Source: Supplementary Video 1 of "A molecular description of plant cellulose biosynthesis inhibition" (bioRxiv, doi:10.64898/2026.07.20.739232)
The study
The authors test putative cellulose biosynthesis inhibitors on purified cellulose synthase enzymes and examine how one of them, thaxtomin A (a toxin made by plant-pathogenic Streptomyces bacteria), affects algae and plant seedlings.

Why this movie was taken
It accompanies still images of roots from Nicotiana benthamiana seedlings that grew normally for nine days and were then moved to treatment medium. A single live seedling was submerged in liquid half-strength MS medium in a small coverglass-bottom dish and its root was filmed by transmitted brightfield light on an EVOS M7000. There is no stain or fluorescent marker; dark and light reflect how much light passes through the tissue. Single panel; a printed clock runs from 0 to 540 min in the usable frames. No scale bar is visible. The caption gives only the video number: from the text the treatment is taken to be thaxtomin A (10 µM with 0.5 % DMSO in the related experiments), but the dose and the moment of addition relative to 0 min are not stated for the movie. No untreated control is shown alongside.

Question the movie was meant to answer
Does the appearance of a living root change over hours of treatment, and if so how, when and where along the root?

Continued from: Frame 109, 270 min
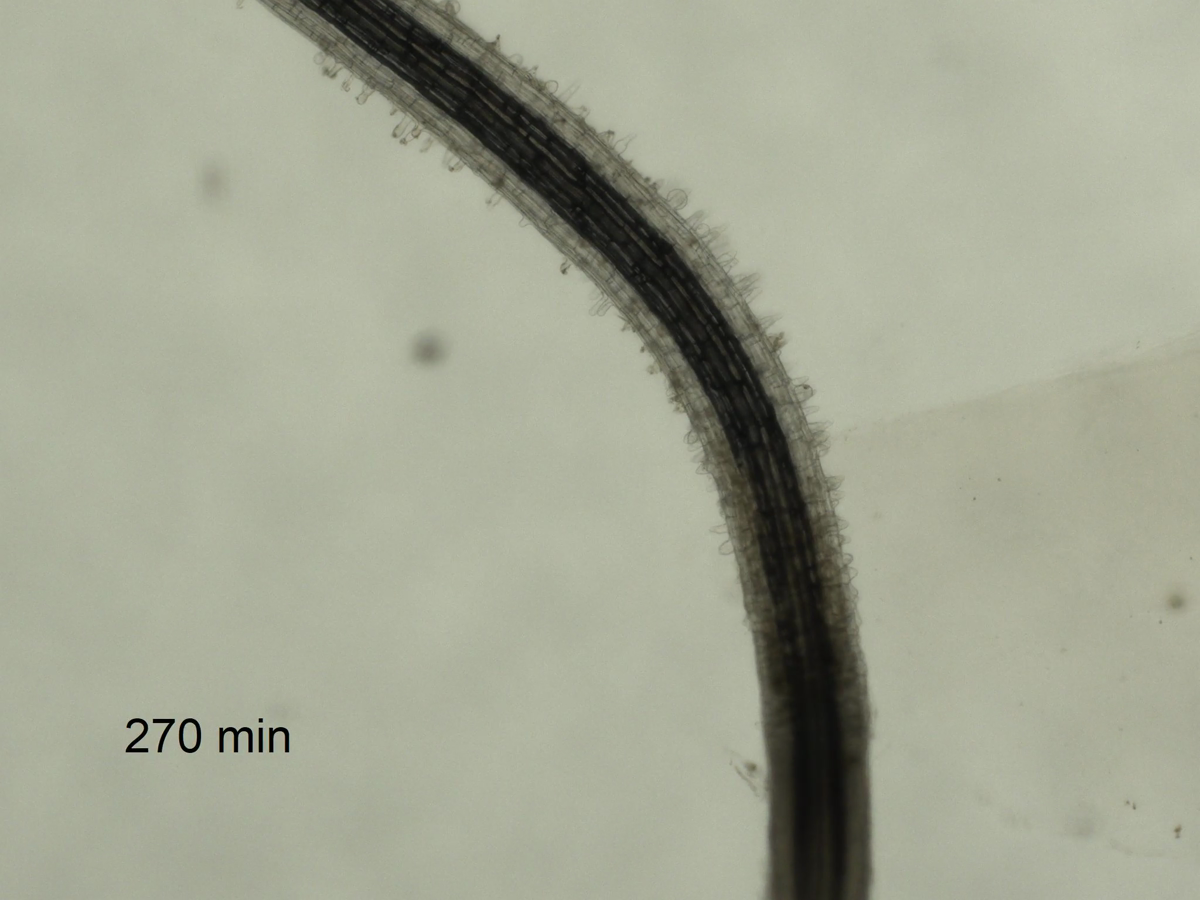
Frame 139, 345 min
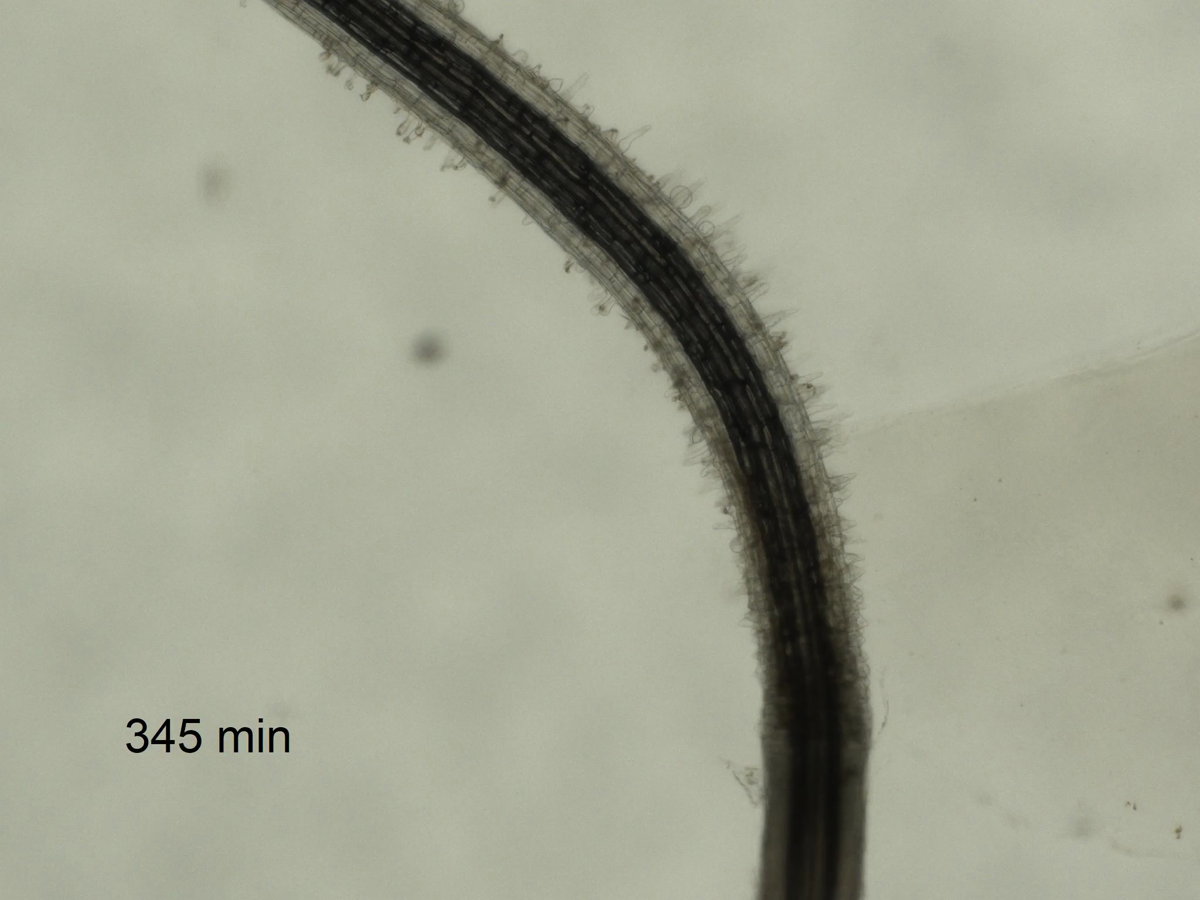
Epidermal cells in the discoloured zone are now turning domes into young root hairs. Many rounded, thin-walled domes seen at 270 min have gained a pointed, pale-walled tip that reaches further from the surface, which fits the switch from bulging to tip growth in turgid cells. Around the outer bend, several bulges have likewise become longer, narrower projections.

Other cells do not make that switch. The largest balloon on the outer bend has kept swelling evenly since 120 min, to nearly twice its early diameter, and a second round cell has appeared beside it. Even swelling means that turgor is high while growth is not focused at one point; in maize, loss of a cellulose-synthase-like protein arrests hairs at the bulge stage (PMC5052636), so altered wall synthesis is a plausible cause. On the inner side of the bend and in the browned zone, individual pale bulges have become dark knobs, probably collapsed cells.

The haze has deepened up to a fairly abrupt tipward limit, beyond which tissue remains paler. The outer flank makes a small shoulder there, and the tissue beyond has begun to lean toward the inner side of the bend. The core has stayed dark and streaked, which weakens my earlier reading of local gas loss. Elongation continues very slowly, close to that limit.

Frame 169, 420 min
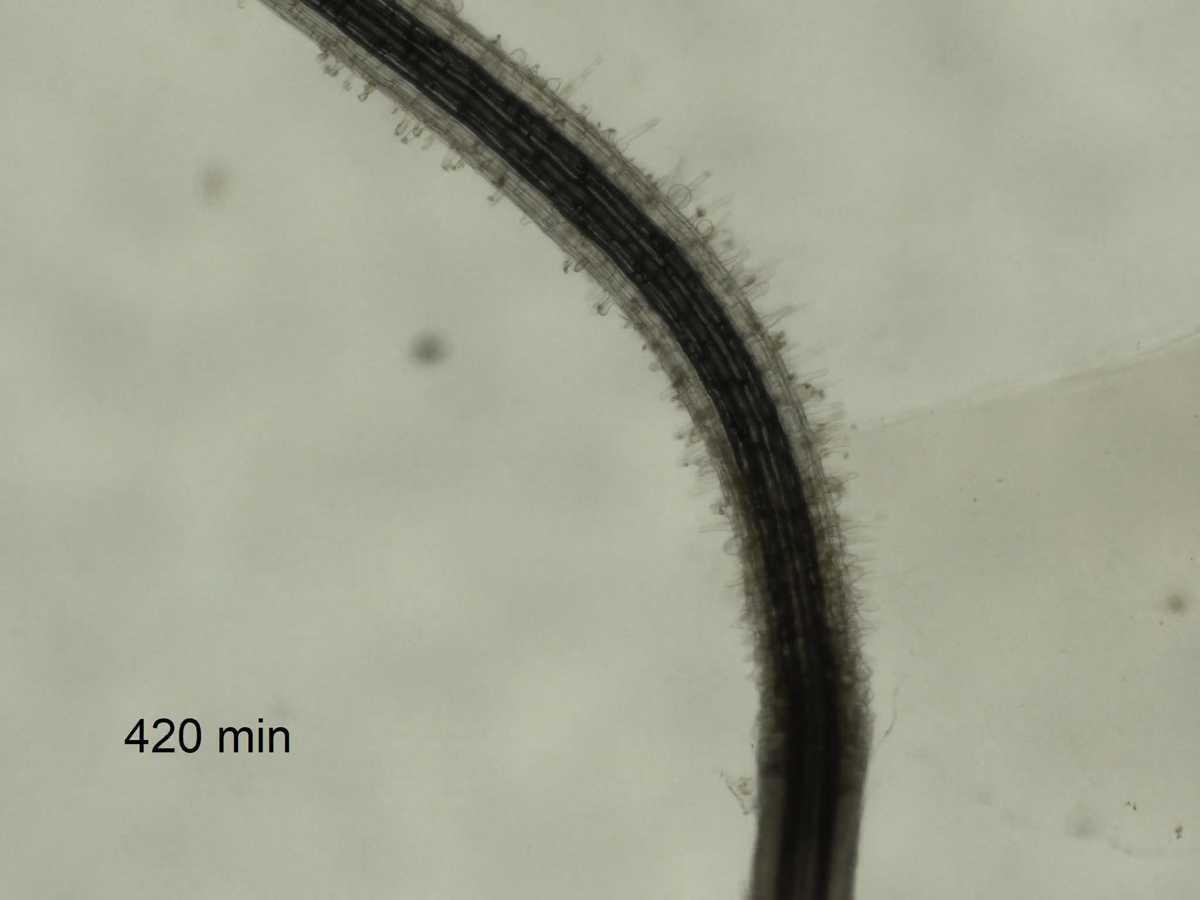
Many epidermal cells in the browned zone are alive and extending as root hairs. On both flanks, short pointed projections have lengthened steadily into slender, pale-walled tubes, and the longest hairs on the outer bend have also extended. Such narrow outgrowth needs turgor and fresh wall delivered to the hair tip. Continued hair growth does not exclude reduced cellulose synthesis, since hair tips also depend on other wall polymers.

Cell fates differ even between neighbours. Next to two persistent balloons on the outer bend, a hair with a swollen end was intact at 375 min and a small dark remnant at 390 min, and it did not recover. Such sudden loss fits bursting or rapid loss of turgor at a weak hair tip, though contact with debris could contribute. On the inner flank of the browned zone, another dome has swollen into a balloon.

The browning has moved tipward by about a third of a root width on the inner flank and still ends abruptly. The shoulder on the outer flank there is now broader: the root just behind the limit is about a tenth wider than at first, while tissue beyond is hardly wider, so this is probably modest local swelling plus the bases of new outgrowths. The tipward part leans further inward, by about 7 degrees, through uneven growth or drift. The core remains dark, so widespread gas loss is still not supported.

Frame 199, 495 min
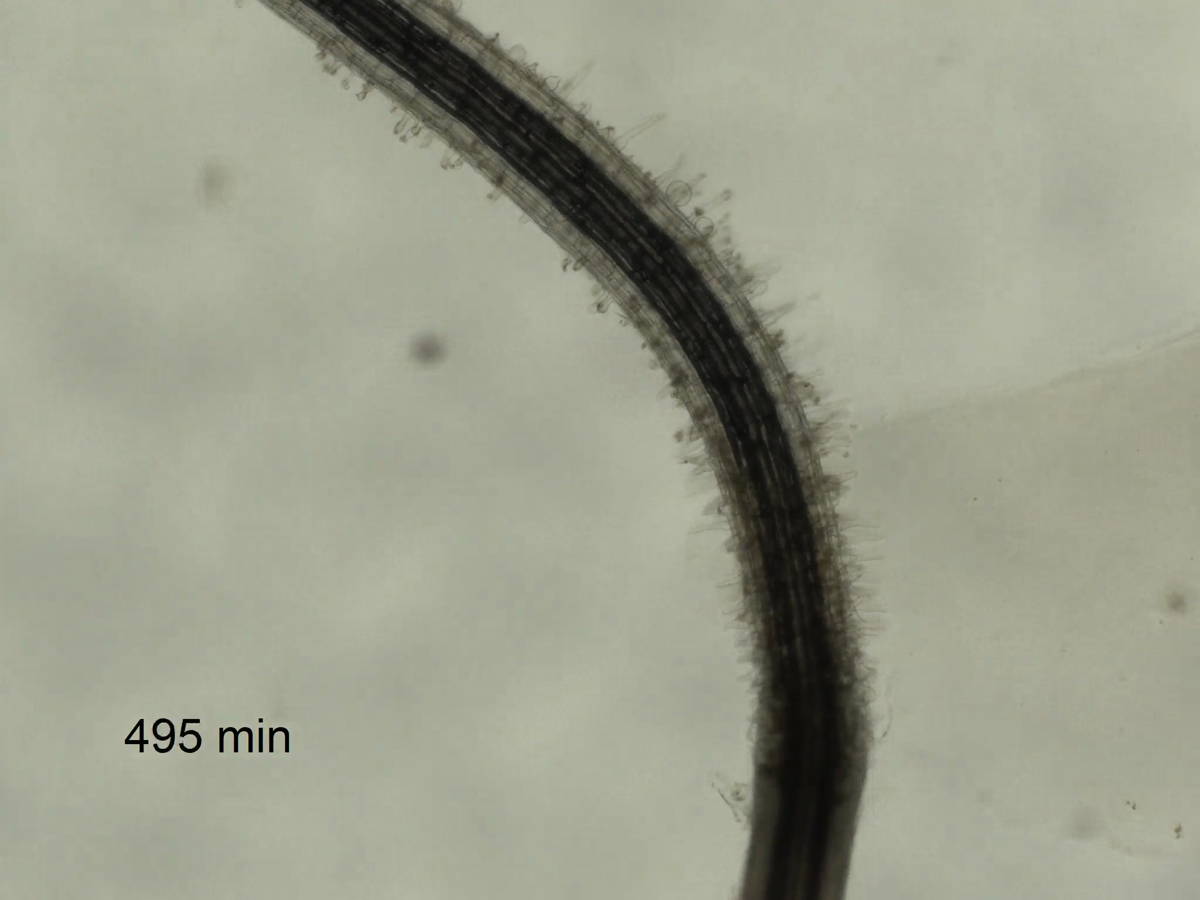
The epidermis is still extending root hairs while growth along the root continues only slowly. On the outer flank of the browned zone, several slender, pale-walled hairs reach further from the surface than at 420 min, so those cells remain turgid and keep adding wall at their tips. Around the bend, the two balloons on the outer side stay round and have almost stopped enlarging, and some outgrowths look browner and denser. On the inner flank of the browned zone, the dome that was a pale balloon at 420 min is now a shrunken brown knob, so cells are still collapsing beside others that grow. The short outgrowths on the older root have hardly changed, so recent hair growth is concentrated in younger tissue.

The part beyond the browned zone has swung steadily inward by about another 3 degrees, while the mature root stayed put. The root therefore bends near this boundary. The outer flank there has lengthened more than the inner, which may be the cause, though passive bending would give the same geometry.

The root still gained roughly a tenth of its width in length, now at the boundary and just beyond it; the browned cells themselves no longer lengthen. Width behind the boundary is about an eighth above its starting value, so local radial swelling is modest but real, even if outgrowth bases add to it. The core remains dark.

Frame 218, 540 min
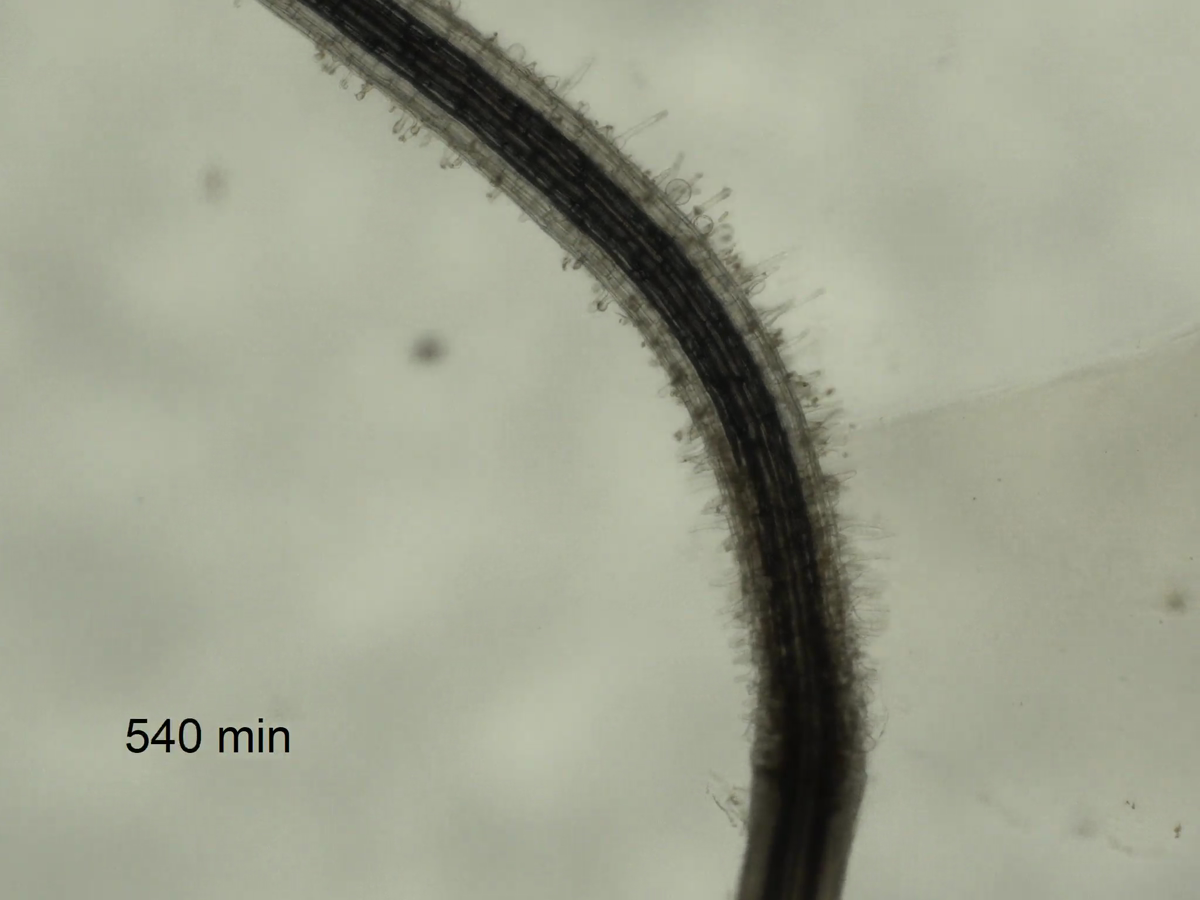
The root changes slowly now, without having stopped. Tissue at the browned zone's tipward limit and just beyond it still lengthens, at about the same low pace as before and roughly a tenth of the fastest rate near 75 min, while the browned cells behind it no longer stretch. The limit itself has stayed with the same tissue, so browning is not advancing. Tissue beyond it leans inward by about one more degree, reaching 11 degrees.

Some hairs may have lengthened a little, so those cells probably keep their turgor, but a focus change after 495 min sharpens hairs and brown knobs and makes small gains uncertain. It also means that knobs newly distinct on the outer bend need not be newly collapsed cells. The balloons there neither elongate nor burst, so their walls still hold pressure even though their growth was never focused into a tube.

Over nine hours, the elongating region grew quickly, abruptly slowed, browned, produced crowded hairs and balloons, and swelled by about an eighth just behind the brown limit, whereas the older root changed little. That pattern fits impaired wall building in expanding cells, but without a control, stress from submergence or a direct toxin-triggered defence response remains possible. The core never cleared, so its presumed gas remains unproven.

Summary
A root lengthens when turgor stretches young cell walls while cellulose microfibrils restrain sideways swelling; epidermal cells later form hairs by localised tip growth. This root first looked intact. From 30 to 105 min it elongated at an increasing pace around and tipward of the bend, and small bumps rose on its epidermis from 60 min. Between 105 and 120 min elongation fell sharply, before any widespread browning. Soon after 120 min, grainy brown haze arose in tissue that had just been elongating; it reached both flanks by 195 min, then spread tipward and, on the inner flank, back into the bend. Domes emerged there by 225-270 min, and many became slender hairs that lengthened through 345-495 min. Others swelled into balloons, and some collapsed to brown knobs within 15 min. The haze reached a sharp tipward limit, where the root swelled by about an eighth and tissue beyond leaned inward from about 345 min. Slow elongation continued there to 540 min. Older tissue changed little. The core stayed dark, so gas loss was not supported. Browning probably reflects phenolic oxidation in stressed or injured cells.

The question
Yes, the root's appearance changes, and the movie shows when and where within the visible stretch. Bumps appear around the bend by 60-90 min; elongation drops at 105-120 min; browning becomes distinct by 195 min in the elongation zone; crowded hairs, balloons, brown knobs and modest local swelling follow by 345-540 min. The hair-bearing older root changes least. The meristem and cap, visible in part at 0 min, then leave view, so their response is unknown. The cause is only partly addressed: the pattern fits impaired wall building in expanding cells, but without a control or a stated dose and time of addition, thaxtomin cannot be separated from submergence, handling or light stress.

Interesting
First, elongation falls before browning, and hairs then crowd through the browned zone to near its limit. Slowed elongation may let hair formation catch up with younger tissue, or ethylene signalling may drive both: in Arabidopsis its precursor ACC inhibits elongation, and ethylene promotes extra hairs (PMC3502322). Cellulose-deficient Arabidopsis roots also show stunting, swelling and hair induction under high nitrate (PMC10828196). The sequence is clear, although refocusing may inflate the early growth rate; the cause is a guess. Untreated roots and an ethylene-perception blocker would test it.

Second, neighbouring outgrowths differ: slender hairs, persistent balloons and sudden collapses, such as the inner bulge at 225-240 min and the hair at 375-390 min. Cells may lose wall strength or growth polarity at different stages. I am confident of the collapses, less so of rupture as their cause. A viability dye, cellulose staining and tip-polarity reporters, followed cell by cell at shorter intervals, would help.

Third, browning ends abruptly at a shoulder, where the root swells and leans inward. This could mark a developmental boundary in toxin sensitivity, with uneven growth or turgor between flanks; passive bending could also explain the lean. The boundary is convincing, its cause uncertain. Calcium and oxidative-burst imaging, with the tip in view and an unrelated cellulose inhibitor for comparison, could separate defence from wall failure.

